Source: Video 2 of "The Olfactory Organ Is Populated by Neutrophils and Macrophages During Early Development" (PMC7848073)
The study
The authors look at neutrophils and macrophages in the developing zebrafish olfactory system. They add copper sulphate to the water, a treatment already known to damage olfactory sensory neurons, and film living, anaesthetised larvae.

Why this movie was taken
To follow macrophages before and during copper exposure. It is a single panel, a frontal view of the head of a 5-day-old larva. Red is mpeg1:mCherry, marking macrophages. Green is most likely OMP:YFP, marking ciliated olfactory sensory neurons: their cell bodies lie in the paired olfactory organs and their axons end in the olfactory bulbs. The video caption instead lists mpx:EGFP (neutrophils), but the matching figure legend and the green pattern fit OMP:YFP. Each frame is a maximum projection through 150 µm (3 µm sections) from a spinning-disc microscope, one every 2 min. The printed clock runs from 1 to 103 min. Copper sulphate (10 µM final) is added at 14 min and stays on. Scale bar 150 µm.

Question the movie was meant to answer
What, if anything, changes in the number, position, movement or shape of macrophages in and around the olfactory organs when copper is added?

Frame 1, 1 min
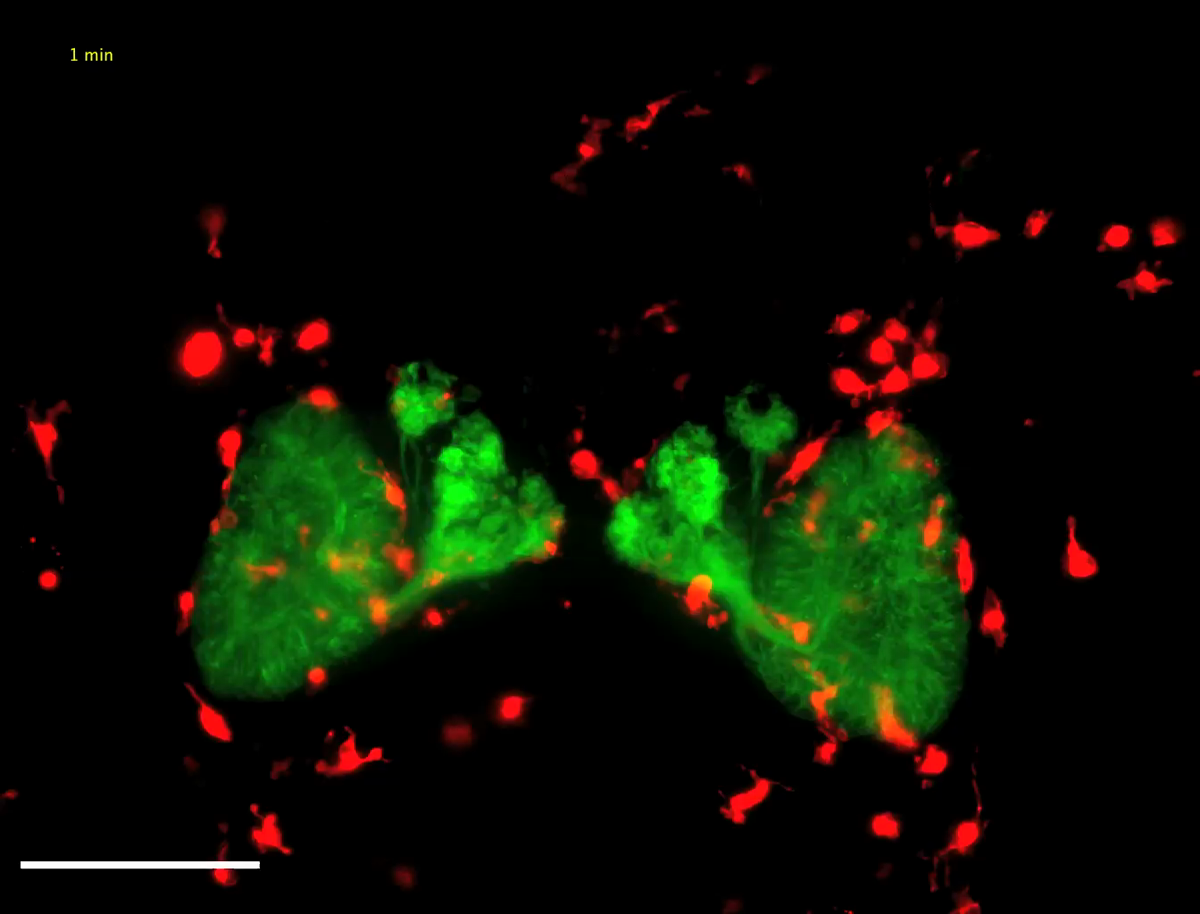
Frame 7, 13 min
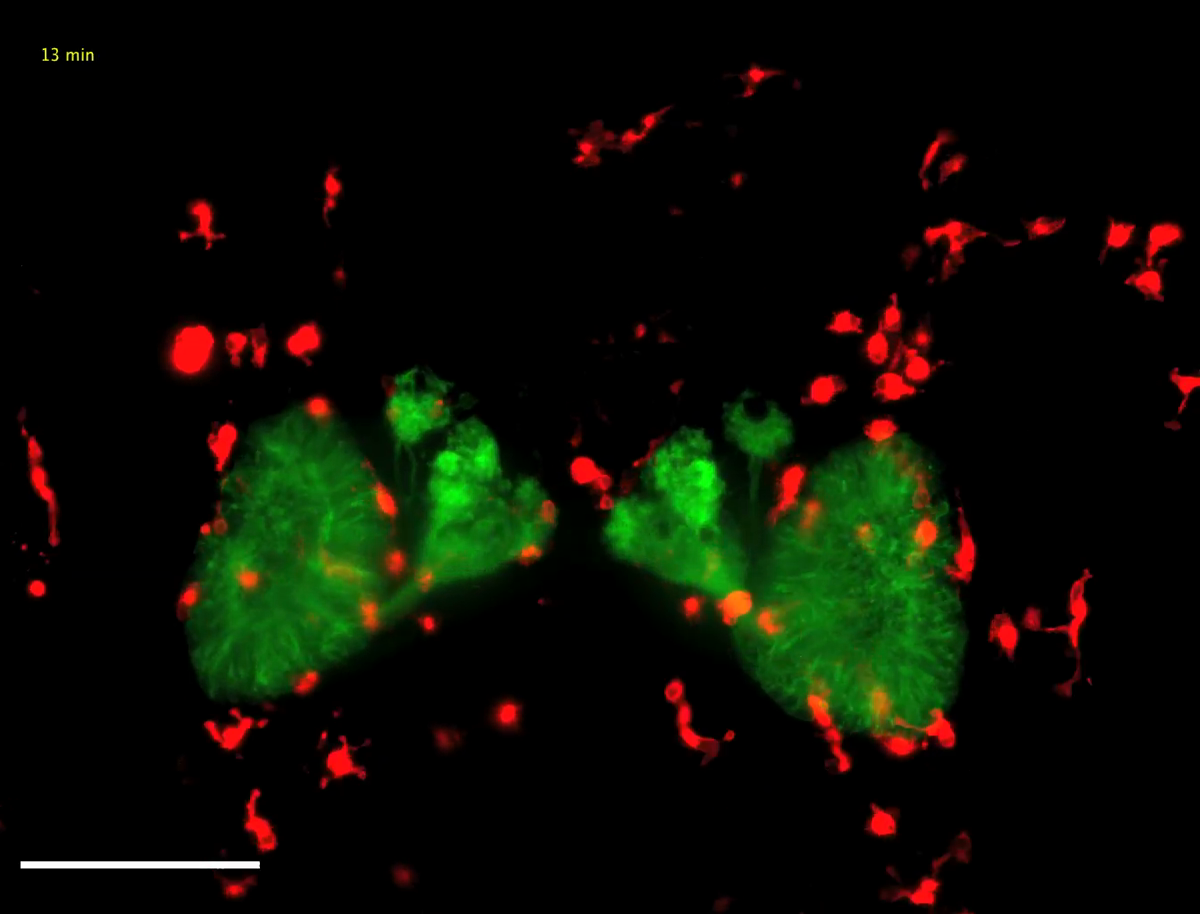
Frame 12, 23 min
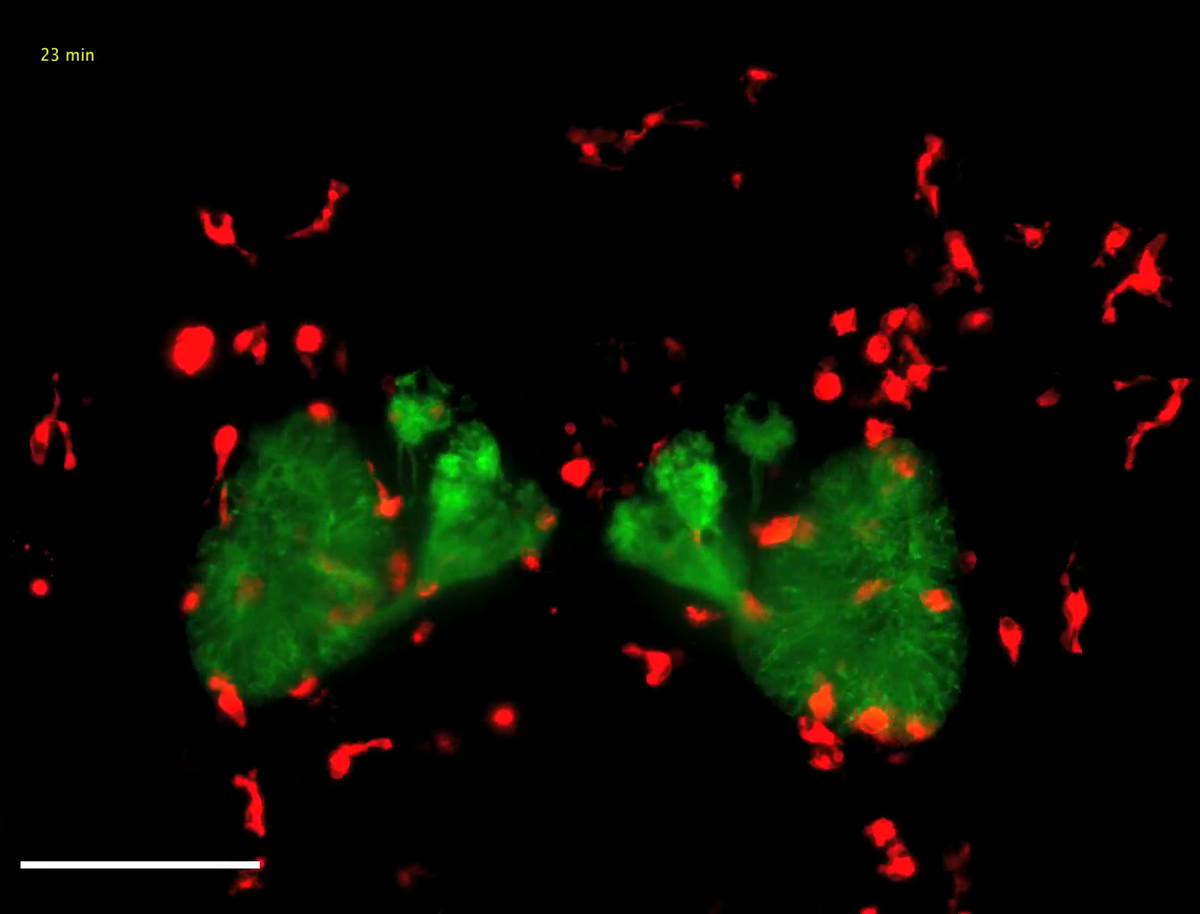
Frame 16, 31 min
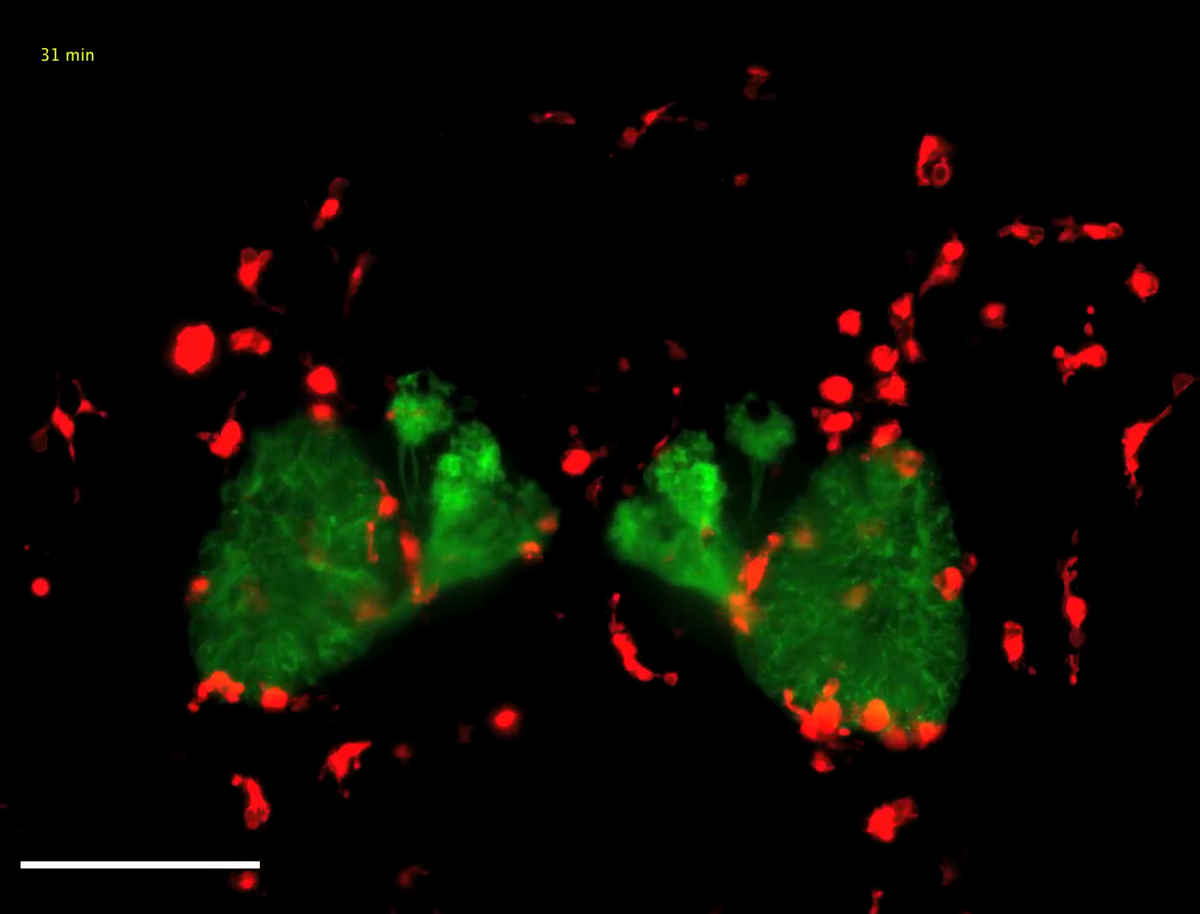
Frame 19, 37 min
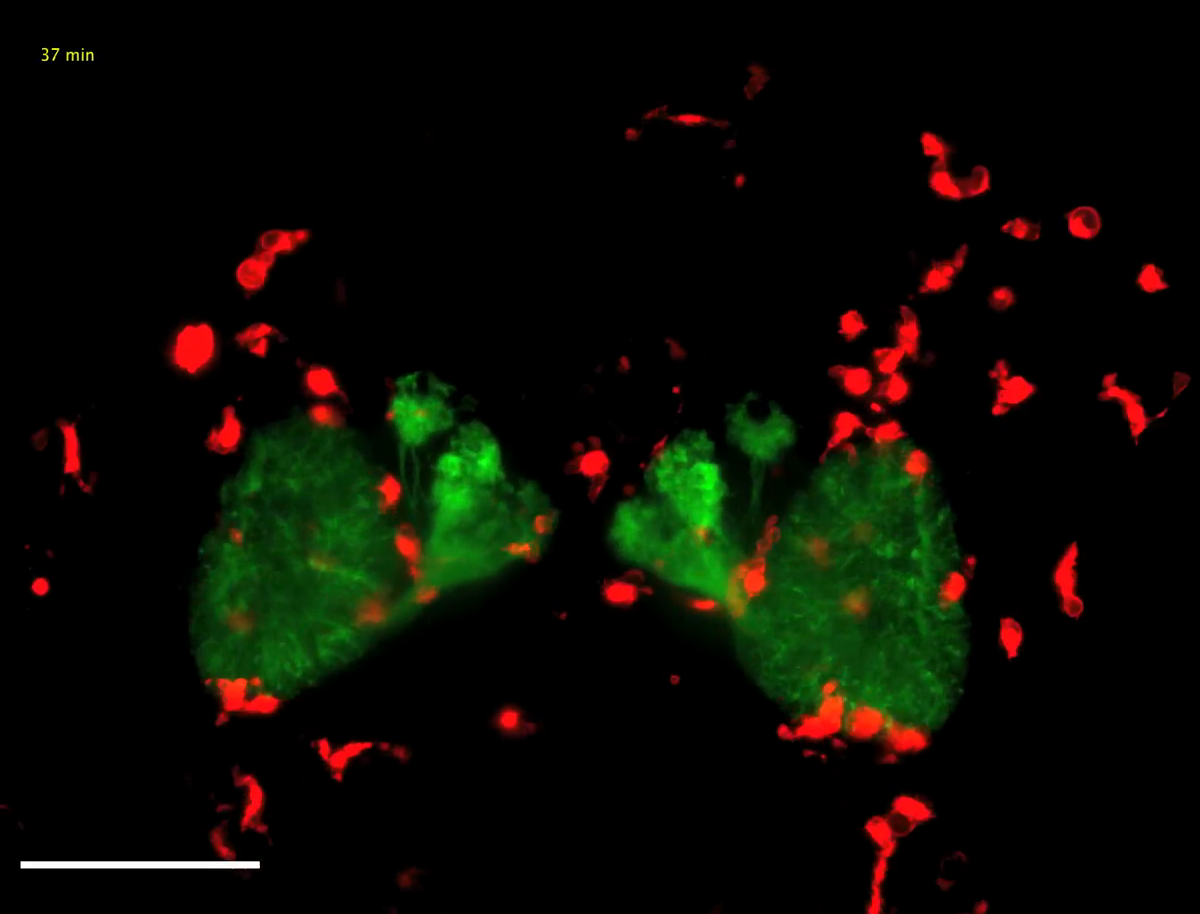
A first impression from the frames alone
Macrophage gathering sites lie beside the olfactory organs in near-mirror positions: possibly cranial neuromasts, a second copper target. Seen: one organ has a compact group above its upper edge from the start. The opposite side begins with a few rounded cells at a roughly mirrored place and ends with clearly more. Rounded cells also collect just below both lower poles, outside the OMP:YFP tissue. Known: supraorbital and infraorbital lateral-line neuromasts lie around the nasal pits, and copper kills their hair cells and attracts leukocytes. Inference: some 'recruitment to the olfactory organ' may be recruitment to unlabelled neuromasts next to it. That would explain why cells crowd the margins and the tissue outside them more than the neuron-filled interior, and why total number at the organs does not rise.

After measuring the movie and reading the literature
Immune cells below the nose: sense organs unproven
After copper, immune cells hold the same mirrored spots just below the two larval zebrafish noses, macrophages in one fish and neutrophils in another, roughly where the paper's staining puts water-flow sense organs, but those organs were not labelled, other such organs nearby attract nothing, and the paper's dying-cell stain shows only the noses.

Do macrophages beside the copper-damaged nose mark a second damaged organ, the lateral-line neuromasts? The tests that would decide this are missing: no copper movie labels neuromasts, and none ablates them. The nearest available test goes against it. In the paper's TUNEL panel, after 4 h of copper, only the olfactory organs stain (Fig 4B). Neuromast cells cleared earlier would be missed, so this lowers the idea without closing it.

What is seen is narrower than first reported. Below both lower poles, scattered cells become columns of round, vacuolated macrophages, and red area about doubles on both sides. In number, the left goes from 1.6 to 3.3 cells per frame, but the right only from 3.0 to 3.6 while each cell grows by half. The right side is therefore mainly swelling, which the paper already describes. Above the organs, the right group precedes copper and shrinks from 6.7 to 4.6 cells; the left rises from 3.7 to 6.9 but stays loose.

The positive evidence is positional. Fig 1B shows a Sox2+ body, not itself marked as a neuromast, below and lateral to each organ. Scaled by eye, it lies about 30 µm from the macrophage groups. In another larva, neutrophils are absent there before copper, arrive after 50-70 min, and hold tight clusters on both sides until the end; 1.3% of mirrored random pairs match that. The macrophage groups coincide with those spots within about 20 µm (partly post hoc).

But only one of three neuromast pairs behaves this way. The marked medial pair empties of macrophages, and the upper pair gains on one side. Video 4 repeats the lower site loosely on one side, and Video 3 cannot test it. So the macrophage groups themselves rest on one larva.

The authors' own readings remain strong rivals. They report macrophages accumulating at the ventral-basal organ from this same movie (Fig 7D'), and neutrophils on a ventrolateral lymphatic at 7 dpf (Fig 8B'). Fig 3A shows only dorsal lymphatics at 5 dpf, which weakens the latter here.

Whether macrophages increase inside the organ is unsettled by my measurements: area rises, my counts do not, and the paper counts 6.2 to 11.5. The first reader's premise is thus neither confirmed nor refuted.

Copper-driven homing to neuromasts is known. What would be new is its happening beside the nose. I give that about one in three for the lower groups and little for the upper. A hair-cell dye in the same larvae would settle it.

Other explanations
A. Response to the damaged olfactory organ, cells stopping and swelling at its ventral-basal margin (about 30%). For: the paper says this from the same movie (Fig 7D', boxed from Fig 6A'''); only the organs are TUNEL positive; YFP fades. Against: columns reach about 60 µm beyond the organ, and Video 1 neutrophils hold an off-organ spot for over 2 h.
B. Ventrolateral nasal lymphatic (about 25%). For: copper-induced neutrophil clusters sit on a lyve1b branch at 7 dpf (Fig 8B') and Fig 10 draws macrophages there. Against: Fig 3A at 5 dpf shows only dorsal vessels and the nasal branch is called 'now visible' at 15 dpf. In Fig 8B the clusters lie on the organ rim, so they need not be the same site as in Video 1.
C. Pre-existing bilateral niches (about 10% for the lower groups, favoured for the upper right). For: Fig 5A control has neutrophils below both organs; 1.6 and 3.0 macrophages per frame are present before copper. Against: no neutrophils at the Video 1 spots before copper.
D. Drift or saturation: position excluded. Depth is untestable in a projection.

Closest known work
PMC3022775 (opened) is nearest: 10 µM copper damages neuromasts and leukocytes coalesce on them. Same agent, dose and behaviour; the passages read concern trunk and tail, with only a mention of an olfactory pit area in a supplement.
PMC7820375 (opened): 1-2 macrophages sit within 25 µm of uninjured trunk neuromasts; neomycin makes nearby ones engulf hair cells without changing the number. Different agent and region.
PMC7848073 (source, opened): same movies, explained by olfactory damage and lymphatics.
PMC11844535 (search hit only): anatomy of head lateral lines.
Left as new: only the coincidence of macrophage and neutrophil spots below the nares with an unmarked Sox2+ body in Fig 1B. Six searches found no paper that separates the two targets in the head.

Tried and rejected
All three Fig 1B pairs as recruiting sites: 1 of 3 gains on both sides. Upper pair: right loses cells, Video 1 neutrophils absent there (0-1 µm2 late). Video 4 as a clean repeat: failed. Cell counts to back the area rise: succeeded left, weak right. TUNEL as a test of neuromast death: came out against. My earlier draft treated the area rise as a rise in cells and said the organ total rises; both are withdrawn or narrowed. No tracking was done. Landmarks were read by eye (my estimate 15-20 µm error). First neutrophil script ran out of memory, rerun.

